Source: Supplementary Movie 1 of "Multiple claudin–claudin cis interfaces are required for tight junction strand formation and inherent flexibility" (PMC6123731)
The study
Tight junction strands are linear polymers of claudins that seal the space between neighbouring cells. The authors combine live imaging, freeze-fracture electron microscopy, molecular modelling and mutagenesis to ask how claudins pack side by side within a strand.

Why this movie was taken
It is the live-imaging part of the basic description of strands. Cultured Rat1 cells, not expected to make tight junction proteins of their own, stably express mouse claudin-2 tagged with GFP. Strands form where lamellipodia of adjacent cells overlap, so they lie within the confocal imaging plane. Single panel, greyscale: bright signal is claudin-2-GFP; cell outlines are not labelled. No treatment is mentioned. Spinning-disk confocal time series, 227 frames; the printed clock runs from 00:00 to 37:40 (read as min:s, so about 10 s per frame). Scale bar 2 µm.

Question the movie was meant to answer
What, if anything, happens to the shape and position of individual claudin strands over time in living cells?

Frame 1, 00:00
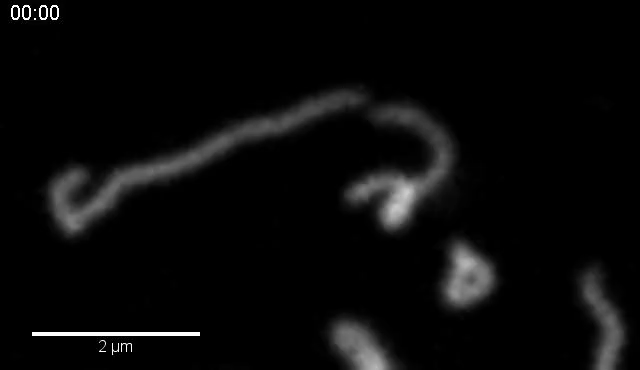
Claudin-2-GFP has assembled here into tight junction strands, linear polymers of a four-pass membrane protein. From other work, claudins pack side by side within each membrane, while their extracellular loops engage claudins in the facing cell, so a strand is a paired structure spanning both membranes. In epithelia, strands join into a meshwork that seals the space between cells, and claudin-2 also forms small cation- and water-permeable pores. Rat1 fibroblasts are not expected to make tight junction proteins of their own, so these strands should mostly show what claudin-2 itself does, plus the membrane and cytoskeleton around it. In other work on Rat-1 cells, however, claudin-2 able to bind the scaffold ZO-1 was constrained by it and coupled through it to F-actin (PMC7946388). The movie asks whether strands hold their shape and position or bend, break and rejoin.

At the start the polymers are sparse and separate rather than a continuous network. One strand runs about 4.5 µm, including a sharp hook at one end, so the polymer tolerates tight curvature. Its other end nearly meets an arched strand, across a narrow gap that could be a break or two neighbouring ends. The arch meets a short side arm and a brighter stub, and nearby a strand closes into a submicron loop. The brighter, thicker segments are probably several strands bundled or folded below optical resolution. A single frame cannot show motion.

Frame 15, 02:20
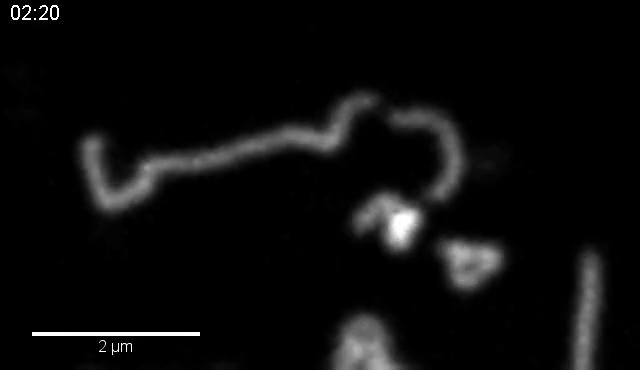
The claudin-2 strands behave as flexible polymers that bend and can break within minutes. The hook on the long strand swings open and its bend moves inward by about half a micron, while the far end barely moves. From about 01:10, a shallow bend near that far end sharpens into a kink. The strand's contour length stays roughly the same, so it is probably buckling as its ends are pushed together rather than losing subunits. The lone strand straightens and the small loop becomes more triangular, so simple cell drift cannot explain the motion; membrane flow or actin-driven forces in the lamellipodia are plausible causes.

The arch also separates from the bright stub: their junction is continuous at 01:30, thins by 02:00 and is a clear gap by 02:20. Side-by-side claudin contacts there have probably given way. The stub becomes compact and brighter, perhaps by folding up. The older gap at the arch's other end persists without rejoining.

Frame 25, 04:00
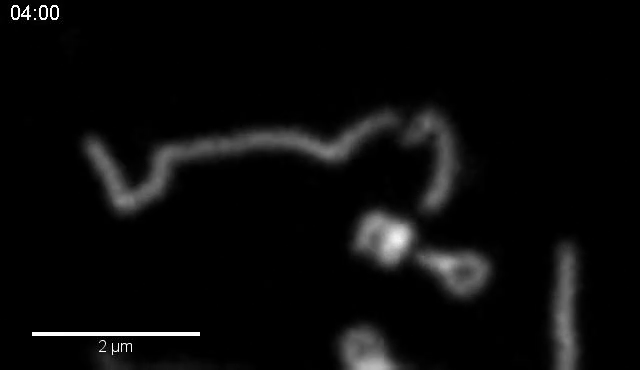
The claudin-2 strands keep reshaping without obvious growth or loss, which suggests that their bends are reversible. On the long strand, the kink next to the arch opens out and the terminal segment swings toward the arch. At the other end, the hook tightens into a V while its tip stays nearly still. Contour length holds at about 4.5 µm, so local bending explains this better than subunit exchange at the ends.

The separated pieces are folding too. The arch's free end curls back from about 03:10 and is a tight hook by 04:00. It still has not joined the long strand across the narrow gap, so proximity alone has not been enough for rejoining. The side arm on the bright stub swings round and nearly closes a small ring. The triangular loop draws out one corner into a tail pointing at the stub, perhaps two strand segments pressed side by side. The lone strand shifts sideways by about 0.25 µm, staying almost straight. These differing motions favour local membrane or actin forces.

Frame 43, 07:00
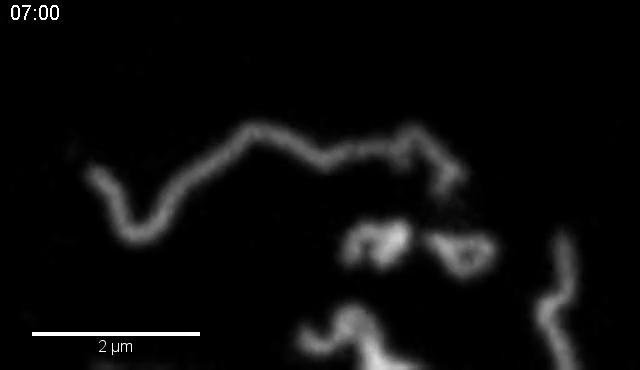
The claudin-2 strands can join as well as break: the long strand's end closes the narrow gap to the arch between about 05:00 and 05:30. The new junction is weak at first, dimming to roughly half to two-thirds of the strand's brightness between about 05:50 and 06:20, then fills in by 06:30 and stays continuous through 07:00. The end appears to meet the arch beside its curled tip, which remains as a small spur, so this looks like end-to-side attachment creating a branch. New side-by-side claudin contacts probably formed once the swinging end reached a suitable position and angle, although strands merely touching below optical resolution would look similar. The connection survives as the arch's free part folds sharply between 06:30 and 07:00.

The loop's tail also comes up against the stub at about 05:20 but withdraws within a minute, so not every close approach joins. The lone strand, nearly straight until 06:00, bows and then kinks within a minute, consistent with local compression or a sideways push. Meanwhile the long strand's V rounds into a U and a new bend rises mid-strand. The stub's near-ring reopens and its bright body elongates and dims, supporting the earlier guess that its brightness came from folding.

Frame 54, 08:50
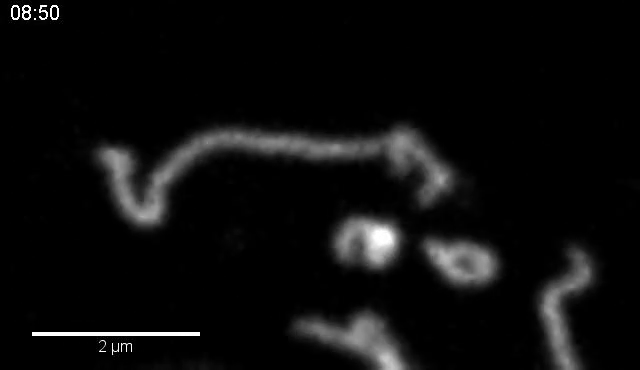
The claudin-2 strands keep their connections while redistributing their bends, so curvature is reversible rather than a fixed feature of the polymer. On the long strand, the two mid-strand bends relax from about 07:20 into a nearly straight stretch, while the U narrows to a V by 08:30. Within the next 20 s, a sharp kink appears on the V's inner limb and the free tip thickens, probably by folding back. The visible contour shortens slightly; that fold could hide some length, though subunit loss cannot be excluded.

The junction with the arch persists beside its spur, which favours a real branch over brief overlap. The stub becomes compact again with an intensely bright spot. Its summed signal, relative to the long strand, is the same as at about 02:30 to within roughly 5%, so the spot is refolding rather than added claudin. The tailed loop stays closed but rounds out. The lone strand keeps its kink while its free end curls, and a nearby strand's curved arm straightens, so whatever bends the strands acts differently over microns; local membrane or actin forces remain the probable cause.

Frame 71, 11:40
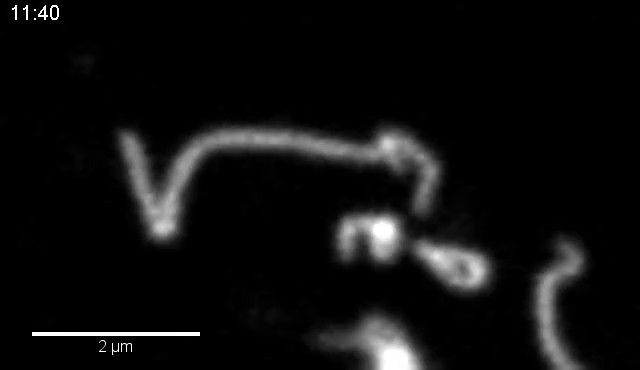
The claudin-2 strands reversibly unfold and refold, and no new break or join is clear. On the long strand, the kink on the V's inner limb smooths out by 09:50. The folded tip then opens gradually, leaving the outer limb straight by 11:40. The contour is again about 4.5 µm, so the slight shortening noted at 08:50 was probably length hidden in the fold, not subunit loss. Bending instead concentrates at the V's apex, which sharpens and brightens from about 10:20, probably because the two limbs now lie closer together than optical resolution.

The branch at the arch persists, its spur now curled into a tiny knot, while the arch's folded end opens and points toward the stub and the tailed loop. The loop's tail lengthens toward the stub, which opens into an inverted U; narrow gaps remain between all three. The lone strand's kink relaxes into a smooth curve. The strand cluster below brightens strongly after 10:40 as its side arm fades, perhaps through bundling, added claudin or a focus shift.

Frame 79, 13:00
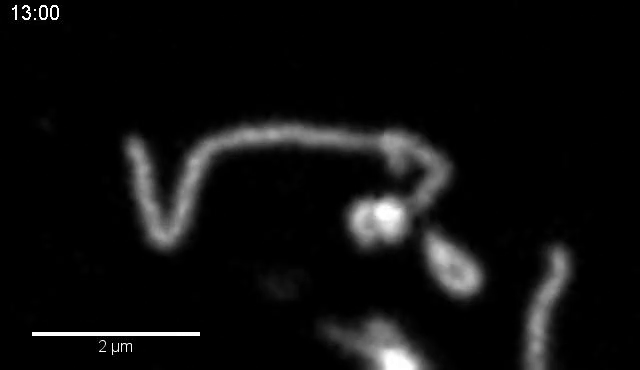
The arch's free end swings back to the claudin-2 stub it broke from around 02:20. As its last segment bends inward, the gap narrows through 12:50, and by 13:00 the two signals touch. If this is a true rejoining, the broken end has kept its ability to bind claudin, but one frame of contact could also be overlap below optical resolution. The stub meanwhile closes its inverted U into a compact, two-lobed body. The loop's tail nearly touches the stub at 12:00, a single frame, then by 12:10 has pivoted away toward the arch's end; the loop stays closed and separate, so whole fragments can reorient as well as bend.

On the long strand, the V's apex rounds and loses its bright spot as the limbs separate, supporting the idea that crowded limbs, not added claudin, made it bright. The branch persists while its knotted spur opens into a short side arm. The lone strand's curled end straightens, mostly after 12:30, again showing reversible bending.

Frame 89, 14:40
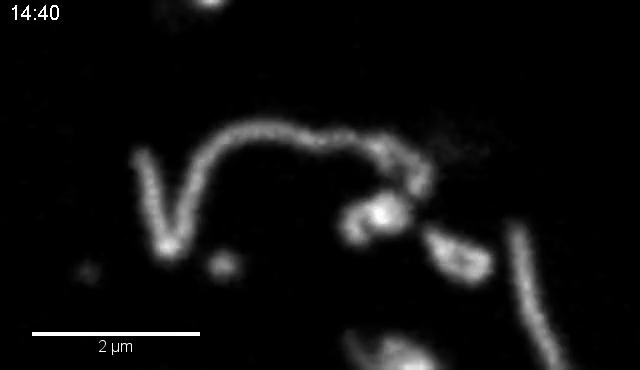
The arch's end does not stay attached to the claudin-2 stub: the merged signal thins after 13:10 and dips to less than half of strand brightness by about 13:50. The contact was therefore probably brief touching or unresolved overlap, not a stable rejoining. The broken end then hovers beside its former partner, with only a thin gap at 14:40, so closeness alone again does not produce a lasting bond, perhaps because orientation matters. The branch to the long strand, by contrast, still holds.

The lone strand straightens and pivots, its free end swinging about half a micron toward the loop while its lower visible part moves the opposite way. The loop rounds, then turns and flattens without opening, so its tail's brief shortening and return look like reshaping of a closed polymer.

The long strand keeps its roughly 4.5 µm contour while its mid-section dips and the V narrows; its apex brightens again, as expected from crowded limbs. The stub uncurls an arm. Separate round spots, one near the V, may be claudin-carrying vesicles, but none visibly joins a strand.

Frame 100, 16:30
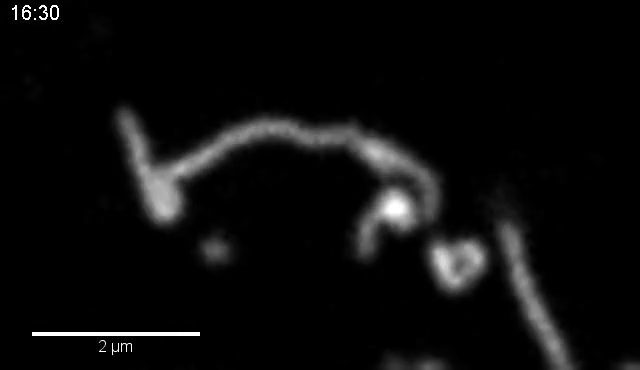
The long claudin-2 strand folds onto itself and makes contact along its own side, pinching the V's base into a tiny closed ring. The inner limb kinks just above the apex by 15:20 and meets the outer limb by about 15:40, enclosing a small dark centre. The contact persists as the ring moves toward the tip's side and its centre fills in by 16:30, while the inner limb swings wide of the outer one. Lasting contact through this pivoting suggests that lateral claudin binding may be holding the limbs, although unresolved touching or crossing is possible. Contour length looks roughly conserved if the ring is counted, so this is folding, not loss.

The arch's end returns to the stub more firmly than at 13:00: their signals merge at 14:50 and stay joined to about 15:20. The end then straightens and slides past the stub's side toward the loop, leaving a shallow dip between them, and at 16:00 a faint bridge to the loop appears for one frame before a gap returns. Contact therefore recurs without fixing the end in place.

The branch to the arch holds while its spur lies down alongside, thickening that segment. The stub's arm unfurls further, and the tailed loop folds into a heart shape. The lone strand stays nearly straight.

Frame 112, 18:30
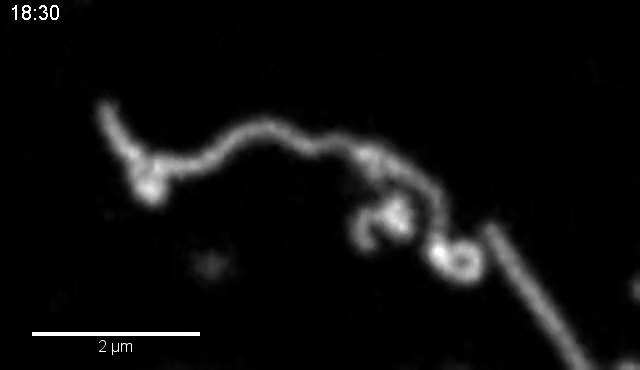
The claudin-2 strands build a larger connected structure by joining ready-made pieces: the arch's free end now attaches to the closed loop. The end reaches the loop's near corner at about 16:50, looks continuous with it by 17:00 and stays so through 18:30, while the arch pulls clear of the stub it had been lying against. Unlike the arch's contacts with the stub, this one strengthens rather than slips as the loop changes from a heart to a rounder ring with a bright attachment point. That favours end-to-side claudin binding, although unresolved overlap remains possible. The long strand, arch and loop now form one chain.

The pinched ring at the V's base also persists, its dark interior faintly visible at times, while the limbs spread and the inner limb sags into a wave. Lasting contact under this bending strengthens the case for lateral binding. The branch's spur partly separates again, still anchored, and the stub's arm curls back. The lone strand straightens and pivots, its end close to the loop without clearly joining.

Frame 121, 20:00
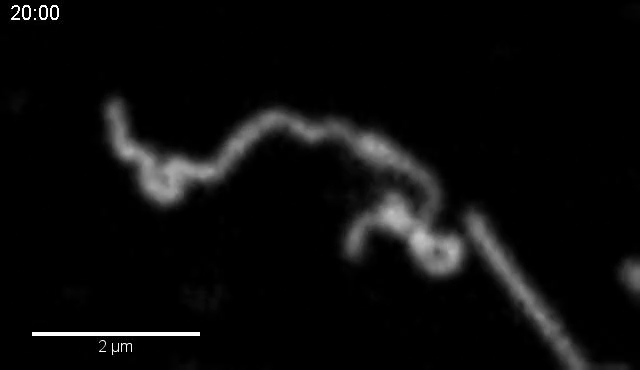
The stub swings into contact with the claudin-2 chain again, this time where the arch meets the closed loop. A narrow gap still separates them at 19:40, but by 20:00 their signals are continuous. If new claudin contacts have formed, a fragment that broke away has been recaptured at a different site. The stub's earlier contacts with the arch did not last, though, so this could again be brief contact or unresolved overlap. Its arm straightens and extends as its body dims, consistent with unfolding, although some general dimming makes brightness a weaker guide.

The arch-loop attachment persists even as the arch's last segment bends inward, further supporting a real bond. The two ends of the chain draw about 0.4 µm closer while its mid-section rises and bends more sharply, as expected of a flexible polymer buckling under compression. The pinched ring at the V's base reopens a small dark centre without coming apart, and the branch's spur lies back along its parent strand. The lone strand's end moves alongside the loop without joining, suggesting that the surrounding membrane carries both.

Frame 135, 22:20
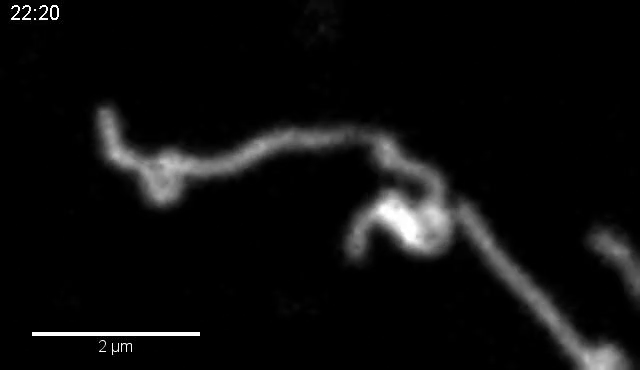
The claudin-2 stub now stays bound to the chain, so a fragment that broke away early in the movie has probably been recaptured. Its signal remains continuous with the arch-loop junction from 20:00 to 22:20, longer than either of its earlier contacts with the arch. Its body brightens strongly by 20:50 and stays bright as it and the loop draw into one compact mass, while the rest of the chain does not brighten similarly. The summed signal of stub and loop together, relative to the chain, changes little after 20:30. Strands packing or folding side by side below optical resolution, perhaps zippering through lateral contacts, therefore explain the brightness better than added claudin. The stub's arm stays free.

The chain's raised mid-section flattens, mainly after 21:10, as its ends move slightly apart, so the earlier buckling is reversible. Bending instead sharpens at the branch, which holds. The pinched ring also persists, now hanging from an almost continuous path between the two limbs, again supporting a lasting side-to-side bond. The lone strand's end comes very close to the loop, but joining is not clear.

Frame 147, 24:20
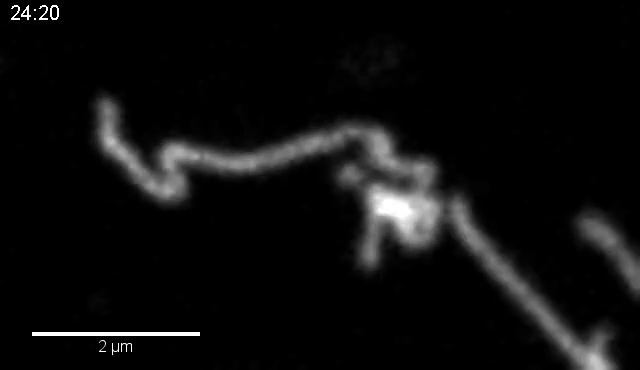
The long claudin-2 strand releases its self-contact: the pinched ring at the V's base unfolds into an open zigzag. Its centre is filled in by 22:40, the outer limb then lines up with the base, and by 24:20 a clear notch separates the two limbs while the strand stays continuous. The side-to-side bond favoured in earlier notes was therefore reversible, if it was a bond at all; about eight minutes of unresolved touching or crossing is also possible. Stored length is paid out without obvious subunit loss.

The chain's other contacts hold. The arch's last segment bends to nearly a right angle yet stays attached to the loop, and the stub remains in the bright mass while its arm straightens and pivots, consistent with a flexible polymer on a stable attachment. A small round spot beside the mass, clear only at 24:20, may be a claudin-carrying vesicle or a fragment. The lone strand's upper end stays against the loop, their signals partly blended until about 23:10, but the dip between them deepens by 24:20, so a minute of near-contact still has not produced a join. At its lower end, the bright cluster opens a side arm from about 23:20, probably by unfolding.

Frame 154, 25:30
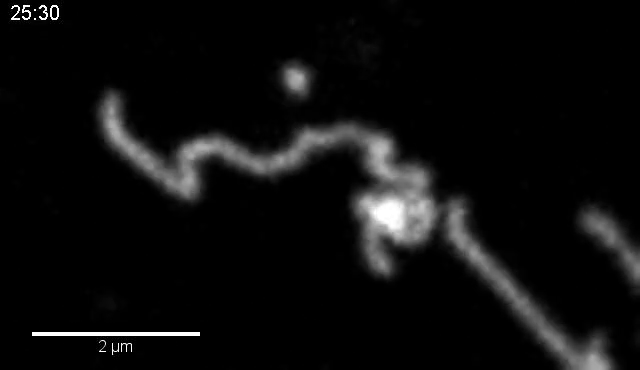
A claudin-2-bearing spot moves past the long strand without visibly joining it, while the strand itself buckles. The spot leaves the bright mass, overlaps the strand at 24:40, lies on its far side at 25:00, overlaps it again at 25:10 and is well clear by 25:30. If this is one object, its steps of roughly 0.3–0.6 µm per 10 s far exceed the movement of the strands. That favours a vesicle, probably passing through cytoplasm beneath the membrane-embedded strand, over the strand fragment suggested as an alternative earlier. The strand's brief brightening is then overlap, with no sign of claudin delivery.

The strand's mid-section deepens into a wave that outlasts the spot's departure, as the zigzag's base shifts about 0.2 µm toward the arch. Local compression therefore explains the bending better than a push from the vesicle. The stub's arm curls, and the loop's dark centre becomes visible within the mass, so that structure has not fully collapsed. The chain's attachments hold, and the lone strand's end bends but remains separate.

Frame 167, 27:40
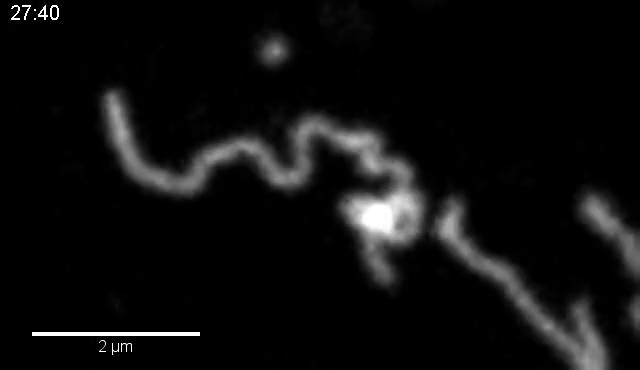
The claudin-2 strands store slack as waves and pass bends along their length while their connections hold. On the long strand, the sharp zigzag at the V's base opens gradually into a smooth, shallow U, while the mid-section wave deepens into a steep S-shape, the drop from the crest near the branch to the trough growing from about 0.4 to 0.6 µm. The free tip barely moves and the bright mass shifts roughly 0.2 µm toward it, so compression between the two ends still fits. Contour length is at least maintained, which argues against subunit loss.

The branch spur thickens and brightens until about 27:00, then flattens along its parent, probably by folding alongside it rather than gaining claudin. The loop's dark centre stays visible at intervals.

The lone strand, straight until about 26:40, also develops a shallow wave as the cluster's side arm extends at its lower end. It remains separate from the loop. A round spot, perhaps the same vesicle, wanders beyond the strands without joining them.

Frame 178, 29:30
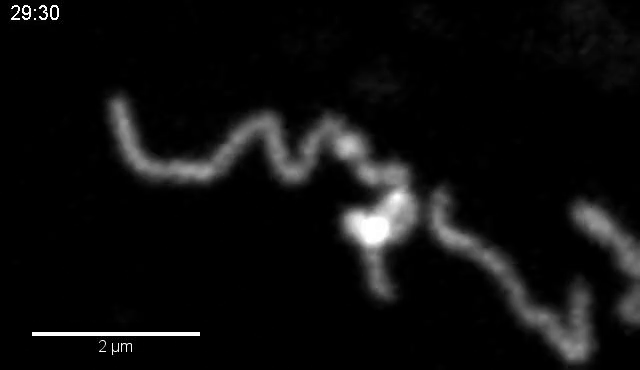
The long claudin-2 strand redistributes its stored slack rather than releasing it. The crest nearer the free tip rises and shifts about 0.3 µm toward the branch, so its limb steepens and the S-shape becomes a more even zigzag, while the U beyond it flattens. The tip moves only about 0.1 µm, so local membrane or actin forces probably add to end-to-end compression.

The branch spur gathers into a compact bright knob by about 28:20 and stays so, most simply by folding onto its parent strand. The arch's link to the loop narrows and dims by 29:30 as the loop draws out. Its contacts may be under strain, but no clear gap shows a break. The stub's arm swings and extends, still anchored.

The lone strand bends near its upper end without joining the loop. Its lower end comes further into view as a sharp V with the side arm, so the earlier "cluster" may be one folded strand or a branch point.

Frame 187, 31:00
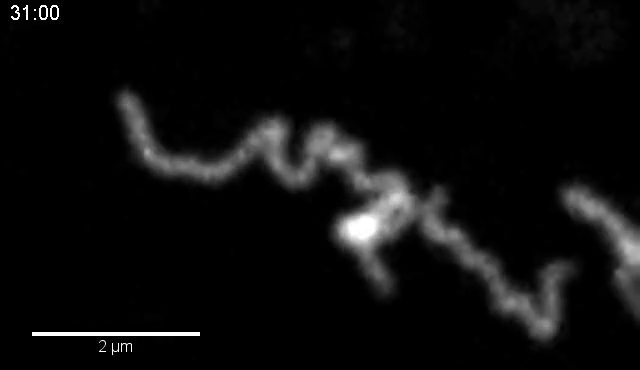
The lone claudin-2 strand buckles under compression and is carried into contact with the loop. Its V-shaped lower end moves about 0.45 µm toward the loop while its upper end shifts much less, and the smooth segment between them crumples into fine ripples. Excess length is therefore probably stored as short bends, although some subunit loss cannot be excluded. A thick spot beside the V around 30:20–30:30 resolves into a kink by 31:00, so a local fold explains it better than added claudin.

A narrow gap to the loop remains at 30:40, but by 31:00 the signals touch. Earlier touches did not always last, so this may be a new claudin bond or unresolved overlap.

The long strand's two crests draw closer, and its knob spreads out, as expected if it was folded. The arch's link to the loop regains a fuller signal, so the earlier thinning did not lead to a break. The loop's dark centre reopens as the stub's bright body pivots outward, still attached.

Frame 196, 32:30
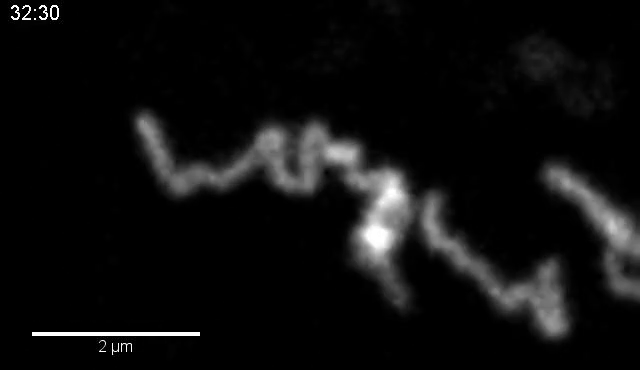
The lone claudin-2 strand keeps touching the loop without staying joined to it. A narrow dip returns by 31:20, then the signals blend again from about 31:30 to 32:10, as closely as at 31:00 or more so, before a definite gap opens at 32:20 and remains at 32:30. These contacts were therefore probably repeated touching or unresolved overlap, again showing that proximity alone does not secure a claudin bond.

The same strand smooths its fine ripples, mostly by 32:00, while bending concentrates near its lower end. There the V closes into a thick, short segment with a sharp bend leading into it, probably because its two limbs now lie side by side. Slack has apparently moved along the strand rather than being lost, though the limbs could also be forming lateral contacts.

The long strand's free tip moves about 0.35 µm toward the chain as its smooth U buckles into a sharper corner and ripple, fitting compression. The stub and loop rotate together with the dark centre open, so their attachment survives turning.

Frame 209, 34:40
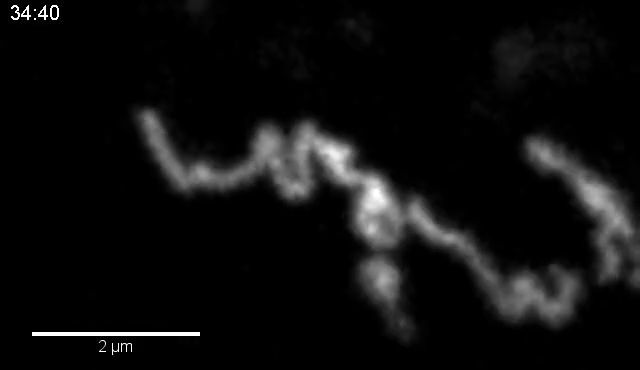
The claudin-2 stub breaks away from the loop again after about thirteen minutes of apparent attachment, so even a long-lasting connection between strands is reversible. The stub's bright body dims and spreads after 32:30 and the link to the loop narrows. By 33:40 only a faint waist remains, and it fades to a narrow, dim gap by 34:40. The loop stays closed around its dark centre, so contacts between the pieces probably gave way. The separating stub rounds up and keeps its arm, but its summed signal falls by roughly a quarter between 33:20 and 34:40 while neighbouring strands hold theirs, so it may also be losing claudin or tilting out of focus. A thin connection below detection cannot be excluded.

The lone strand's upper end follows the loop, their signals again blending for much of 33:00 to 34:40, but secure joining is still not clear. At its lower end, the closed V reopens from about 34:00 into a zigzag with an upturned end, so the thick segment was mainly folded length.

The long strand's corner smooths as its paired crests crowd closer. Its traceable contour is now shorter, about 3.7–4.1 µm, probably because crowded bends hide length, though some subunit loss is possible. Its branch and its link through the arch to the loop hold.

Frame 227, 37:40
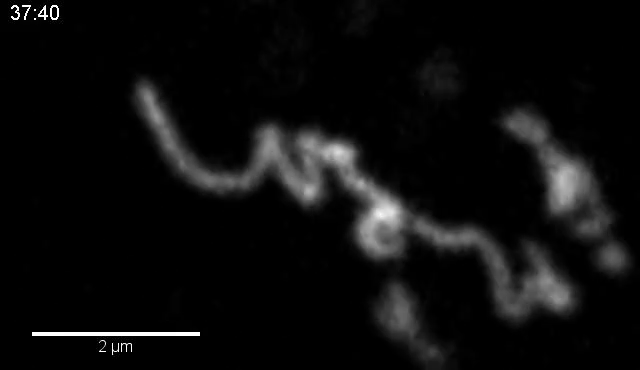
The break between the claudin-2 stub and the loop proves real: the stub drifts away and a gap of roughly 0.35 µm opens, while the loop remains closed around a clearer dark centre. The bond between fragments failed, not the loop itself. The two pieces then fare differently: the loop's summed signal is still close to its early value relative to the long strand, whereas the stub fades to about a third of its own. The stub may be losing claudin or leaving the focal plane; the movie cannot tell which.

The long strand relaxes as its free tip moves about 0.3 µm outward, smoothing the sharp corner into a broad U. The crests near the branch stay folded, so only part of the slack is paid out. The chain's links to the arch and loop hold.

The lone strand bends at a new shoulder while its lower zigzag folds into a thicker mass. Its upper end lies beside the loop at 37:40, but the faint bridge is only about half as bright as the strand, so no join is shown. Beyond it, a forked strand draws its arm in and brightens, probably by folding or bundling; a round spot that comes into view beside it after 36:10 ends separated by a narrow gap.

Over 38 minutes, these strands behave as flexible, persistent polymers whose connections can form and break, probably while membrane and actin forces move them.

